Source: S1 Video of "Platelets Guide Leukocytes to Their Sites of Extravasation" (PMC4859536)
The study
The authors use multichannel in vivo fluorescence microscopy on the exposed cremaster muscle of anaesthetised mice to study how platelets, neutrophils and monocytes interact with each other and with the vessel wall during acute inflammation.

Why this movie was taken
It is part of the basic description of these cells in inflamed vessels. It shows one postcapillary venule (inner diameter about 25 µm) in a CX3CR1-GFP/+ reporter mouse, 6 h after injection of the chemokine CCL2 into the scrotum. Single merged view. Red: neutrophils (anti-Ly6G antibody). Green: GFP, here marking monocytes (dimmer GFP in inflammatory, brighter in nonclassical; tissue macrophages outside vessels are also GFP-positive). White: platelets (anti-GPIbβ antibody). Blue: endothelial junctions (anti-PECAM-1/CD31 antibody). 20x water-immersion lens, epifluorescence. 13 frames; frame interval, scale and flow direction are not given. It is not stated whether the frames follow time or step through focus, so changes between frames may be partly focal.

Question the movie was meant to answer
Where are platelets, neutrophils and monocytes located relative to each other and to the endothelial junctions in an inflamed venule?

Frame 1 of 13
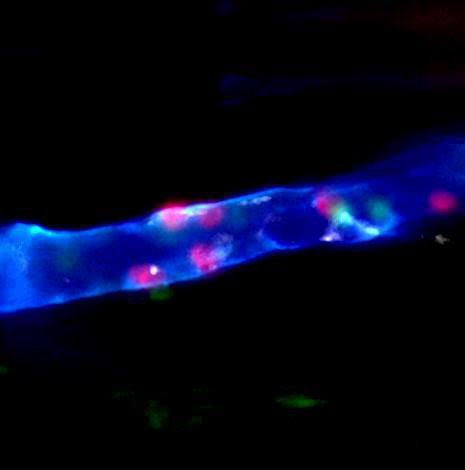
The postcapillary venule is the vessel segment where leukocytes leave the blood for tissue. Its endothelium is a single cell layer joined at PECAM-1-rich junctions, and in other inflamed venules selectins slow passing leukocytes until chemokine-activated integrins hold them, so they can crawl and cross, often at junctions. CCL2 mainly recruits inflammatory monocytes through CCR2. By 6 h neutrophils are present too, probably through secondary signals. Platelets can bind leukocytes or endothelium and may help bring the two leukocyte types together, so the question is who sits beside whom, and where.

The venule is already inflamed. Several rounded Ly6G-positive neutrophils lie along both walls, as expected of adherent cells, though one frame cannot show arrest. A compact GPIbβ-positive spot, about platelet-sized, overlies one neutrophil, and larger platelet deposits line the wall beside others. Near an oval PECAM-1 outline, possibly an endothelial cell border or a branch opening, platelets, a neutrophil and GFP-positive cells cluster together. Dim GFP cells within the vessel outline fit inflammatory monocytes, but defocus could also dim them. A GFP cell against the outer wall could be a perivascular macrophage or an emigrated monocyte, while the elongated ones farther out are probably resident macrophages. Epifluorescence superimposes depths, so overlap suggests contact without proving it.

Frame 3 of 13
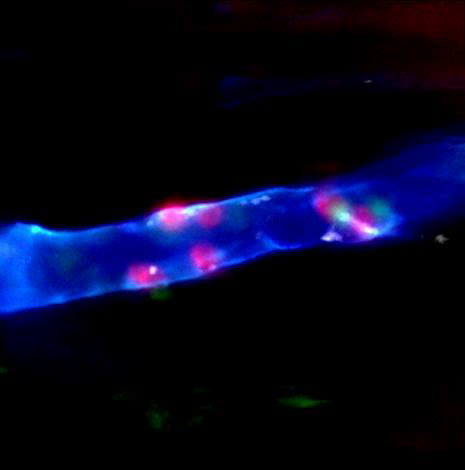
A neutrophil appears to be joining the cluster of platelets, a neutrophil and GFP-positive cells while the other wall-side neutrophils hold their places. The neutrophil that lay apart farther along the venule is next seen at the cluster's edge, overlapping a rounded GFP cell, then beside the platelet-rich strand. If this is one cell, its first step is about 20 µm and its second about 10 µm, taking the 25 µm venule as scale, as expected of a rolling or crawling cell slowed by new adhesions. Platelet P-selectin binding neutrophil PSGL-1 could provide such a hold, but endothelial adhesion could too. Lateral travel favours time over a focus series. A second, blurred neutrophil shows at the wide far end of the venule in frame 2 and has all but gone by frame 3, so some neutrophils pass faster than this one and separate passing cells remain possible.

The stationary neutrophils now look adherent, and one still carries its platelet-sized spot, consistent with a stable attachment. The diffuse platelet signal beside another neutrophil shifts and then fades, while that neutrophil stays put. These platelets may have been loosely held and lost to flow, although the oval PECAM-1 outline also weakens, so some of the fading may be focal.

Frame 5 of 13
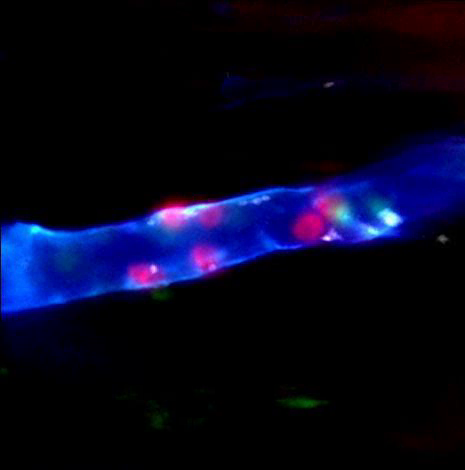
The neutrophil that seemed to be joining the cluster now rolls, or less likely crawls, through it and out the other side, so my earlier reading of a joining cell looks wrong. From the platelet strand it moves past the resident neutrophil and GFP cell, overlaps the triangular platelet deposit while appearing elongated, then emerges rounded within the oval PECAM-1 outline. Its steps shorten from about 12 to 6 µm as it leaves the deposit, against about 20 µm when it first approached. If the frames are evenly spaced, the cluster slows it without stopping it, as short-lived bonds to platelets or endothelium would. Overlap with the resident neutrophil could still create the elongated shape. The strand and deposit stay behind, so they are probably anchored to endothelium or other cells, although the end of the strand at the nearer GFP cell dims, through loss of platelets or focus.

A bright GPIbβ-positive mass appears beside the far GFP cell just after the neutrophil has passed that spot, and it holds its position, consistent with arriving platelets binding there. The neutrophil could have carried them in or pulled them from the strand, though this is only a guess. In a thin neighbouring vessel, a platelet-sized particle advances steadily the same way as the neutrophil. Both movements strongly favour time over focus. The wall-side neutrophils remain adherent.

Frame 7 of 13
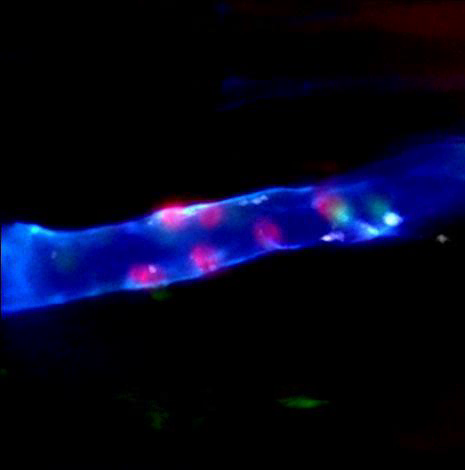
The neutrophil keeps travelling along the venule, so neither the platelet-rich cluster nor the resident neutrophil there has captured it. It clears the platelet deposit in a short step, then takes a longer one to the far border of the oval PECAM-1 outline. This uneven pace fits rolling, with selectin bonds forming and breaking under flow, although crawling remains possible without a frame interval. The neutrophil now looks narrower where it overlaps the junctional border. It may be gripping or deforming there, but overlap is not evidence of crossing.

The platelet deposit it leaves behind changes shape, extending and then lying flatter along the wall, perhaps a loosely packed aggregate yielding to flow. The platelet mass beside the far GFP cell stays, which strengthens the case for firm attachment. A platelet-sized particle newly appears beside the dim GFP cell farther along the venule; it may be passing or binding. The particle in the neighbouring vessel advances once more, then disappears, through flow or defocus. The wall-side neutrophils remain adherent.

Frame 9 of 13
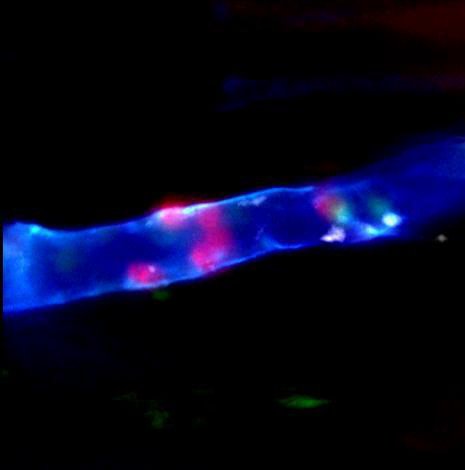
The travelling neutrophil rolls off the junctional border and on to the next group of adherent neutrophils, so it neither arrested nor crossed there. It regains a round outline once clear of the PECAM-1 border, so its narrowing was temporary: a brief deformation or an effect of overlap. Two equal steps of about 9 µm then bring it between neutrophils near opposite walls, and their Ly6G signals merge into a band across the venule. This could be contact, which in other inflamed vessels can slow a rolling cell through PSGL-1 and L-selectin, but the cells may simply lie at different depths. Blurred Ly6G signal also returns at the wide far end of the venule, shifting between frames 8 and 9, so other neutrophils are probably passing there.

The wall-bound platelet deposit gathers back into a compact, upright shape after lying flat, as expected of an anchored, pliable aggregate moved by flow. The particle beside the dim GFP cell is gone while that cell stays, so it was probably a passing or briefly held platelet. The mass beside the far GFP cell keeps its place and brightness, pointing to firmer attachment. The spot on the wall-side neutrophil also keeps its place but has dimmed to about half its starting brightness, so it may be slowly leaving focus or losing platelet material.

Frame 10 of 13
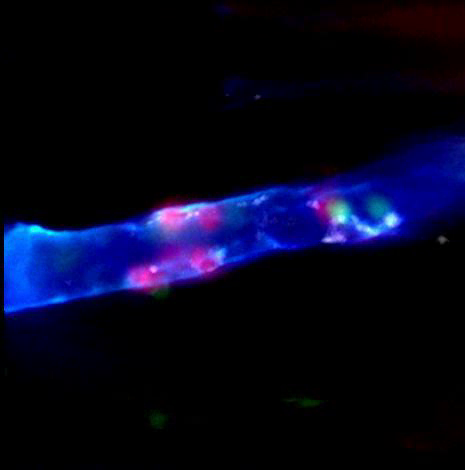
The travelling neutrophil probably keeps rolling past the adherent group, so its brief alignment with them did not become a lasting hold. The Ly6G band across the venule breaks up, uncovering separate neutrophils that keep their places near opposite walls, and a softer Ly6G signal now lies between two neutrophils on one side. If this is the traveller, it has continued the same way by about 16 µm, a longer step than the last two, and shifted toward that wall. Its blur fits this faster motion or another depth.

GPIbβ signal strengthens at several sites at once: between the two GFP cells, at the resident neutrophil's edge, beside an adherent neutrophil and along the opposite wall. At the same moment the elongated GFP cell out in the tissue drops to about half its brightness, which platelet binding in the venule cannot explain. The plane of focus has therefore shifted, and much of the gain is probably platelets already there coming into view. Either way, platelets sit beside both leukocyte types and appear to bridge the GFP cells. The spot on the wall-side neutrophil persists, supporting firm attachment. Particles newly visible in the neighbouring vessel may be passing or bound platelets.

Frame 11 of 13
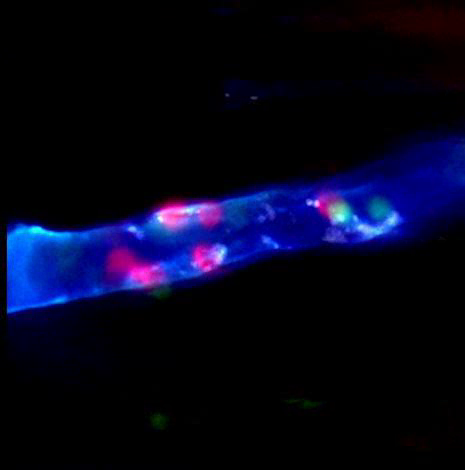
The travelling neutrophil probably rolls past the last adherent neutrophil in the group, so the earlier blurred Ly6G signal does look like this cell in transit. A rounded neutrophil now sits just beyond the spot-bearing wall-side neutrophil, nearer the lumen, about 19 µm farther the same way. Their edges overlap, so a brief tether between them is possible, but the adherent cell has not moved.

The platelet picture changes mostly because the focus keeps shifting. A GPIbβ-positive speck that stayed fixed outside the vessel until now vanishes in this frame, while the cluster's neutrophil and GFP cells sharpen. The compact mass beside the far GFP cell gives way to a band continuous with the strand toward the other GFP cell, and the triangular deposit fades. This may be a different level of the same platelet layer rather than an aggregate spreading, though the layer does appear to link the two GFP cells, probably monocytes. The fading of the spot on the wall-side neutrophil has the same ambiguity. GPIbβ grows clearer on the opposite wall, at the weakened PECAM-1 border and beside an adherent neutrophil, so platelets line this depth of the venule too. In the neighbouring vessel two particles barely shift, so they are more likely held than flowing freely.

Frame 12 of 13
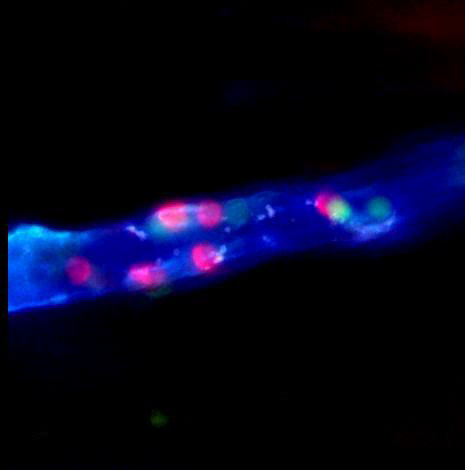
The travelling neutrophil rolls free of the adherent group, so any tether to the wall-side neutrophil was short-lived. It now lies round and alone about one and a half cell diameters (15 µm) farther along, and the cell it overlapped has not moved. This is the third step in a row of about 15-19 µm, against 6-12 µm while it passed the platelet cluster and approached the adherent group. If the frames are evenly spaced it has speeded up, as expected when fewer adhesive contacts hold a rolling cell. It has passed platelets, GFP cells and other neutrophils without lasting capture. A faint, pale tail that includes Ly6G signal lies behind it toward the wall, perhaps motion blur, towed material or a second cell.

GPIbβ signal falls at several sites: the band between the GFP cells turns diffuse, the patch below them is lost, and the deposits beside an adherent neutrophil and on the wall shrink. In the same frame the leukocytes look sharp, while the PECAM-1 wall line softens and the elongated GFP cell in the tissue drops out, so the focus has moved to another level of the venule and platelet loss cannot be inferred. The adherent neutrophils and nearby GFP cells stay put and in focus together, one pair still closely overlapping, which supports a similar depth for both cell types and makes their closeness more convincing.

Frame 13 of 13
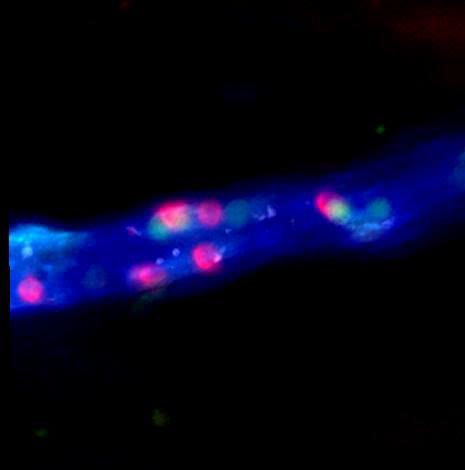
The neutrophil keeps rolling the same way, taking another step of about two cell diameters (19 µm) and drifting toward the wall, so it is still not firmly held. Its outline is sharp and carries no clear GPIbβ signal, so it shows no sign of having kept platelets from the deposits it passed. The pale tail I suggested might be towed platelets probably was not: its Ly6G part has gone with the neutrophil, and a dim, rounded GFP cell remains close to that spot. It may be an inflammatory monocyte, held there or just arriving. A small pale spot now lies just behind the neutrophil at the wall, too faint to identify.

Two platelet-sized particles beside the adherent neutrophils were faint before and are now distinct in nearly the same places, which suggests bound platelets coming into focus. A GPIbβ-positive clump also becomes distinct near the wide end of the venule, by arrival or refocusing. New GFP signals in the tissue and loss of the sharp PECAM-1 wall line support a focal shift, so the apparent displacement of the GFP cell outside the wall is not clear migration.

The resident neutrophils and GFP cells remain closely apposed, with GPIbβ still between the two GFP cells. Platelets thus sit beside both leukocyte types at the venule wall, but their alignment with endothelial junctions stays unresolved and no crossing is seen.

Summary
In an inflamed postcapillary venule, selectins generally let leukocytes roll before activated integrins hold them, and platelets can bind to both leukocytes and endothelium. Both adhesive states appear here. Five neutrophils and several GFP-positive cells, probably monocytes, keep their places from frame 1 to 13, as expected of firm adhesion. Another neutrophil probably rolls past them. It reaches the cluster of platelets, neutrophil and GFP cells by frame 3, leaves by frame 5, aligns with adherent neutrophils in frame 9, passes the last one in frame 11 and travels on alone through frame 13. With the 25 µm venule as scale, its step falls from about 20 µm on approach to 6 µm at the platelet cluster, stays near 10 µm to frame 9, then rises to 15–19 µm. If the frames are evenly spaced, it slows at the cluster and speeds up later. This assumes the same cell was followed throughout; other neutrophils show briefly at the wide end of the venule in frames 2 and 8–9. Steady travel in one direction supports a time series, but absolute speed is unknown without a frame interval.

Platelet deposits change shape. One flattens around frame 7 and regathers by frame 9, and a mass appears beside the far GFP cell in frame 4, just after the neutrophil passes. From frame 10 the focus shifts: a GFP cell in the tissue fades and a fixed GPIbβ-positive speck outside the vessel vanishes. Later platelet gains and losses, including the mass becoming a band in frame 11, therefore cannot be read as real rearrangement.

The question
The movie answers this partly. Platelets lie beside neutrophils and GFP cells within the venule outline, both as small spots and as larger deposits (frames 1, 5 and 11). A platelet-rich strand lies between two GFP cells from frame 1 and is clearest in frames 10–11. A neutrophil and a GFP cell stay closely overlapping in the cluster throughout, and GFP cells adjoin two more adherent neutrophils most clearly in frames 12–13. There both cell types are in focus together, which supports a similar depth. Many platelets and neutrophils lie along the walls.

Position relative to junctions is not resolved. Some platelets lie near PECAM-1 borders (frames 1 and 11), but depths are superimposed and the sharp PECAM-1 lines are lost by frame 13. PECAM-1 is also carried by platelets, neutrophils and monocytes [PMC8431756], so signal over these cells need not mark a junction. Contact is therefore likely but unproven, and no crossing is seen.

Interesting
Three of the five adherent neutrophils adjoin a GFP cell in frame 13. One cell type may help hold the other, or both may favour the same endothelium. I am fairly sure of the proximity, but not of its cause. Confocal stacks compared with randomised positions would test for pairing, and depleting each cell type would test dependence.

The travelling neutrophil takes its shortest steps at the platelet cluster, yet is not captured there and shows no clear platelet signal afterwards. Platelet P-selectin may brake a neutrophil that lacks full integrin activation without stopping it, or it may have passed at another depth. Confidence is low with one cell. Timed confocal tracking of many cells, with and without P-selectin or PSGL-1 blockade, would test this.

A GFP cell lies against the outer wall beside an adherent neutrophil (frames 1–12). In infected skin, perivascular macrophages control neutrophil recruitment, but in TNF-inflamed cremaster most exit hotspots lay near mast cells and fewer than 20% near macrophages [PMC9672103], so this neighbour may be coincidental. Macrophage and mast cell markers, longer imaging and selective macrophage depletion would test it.

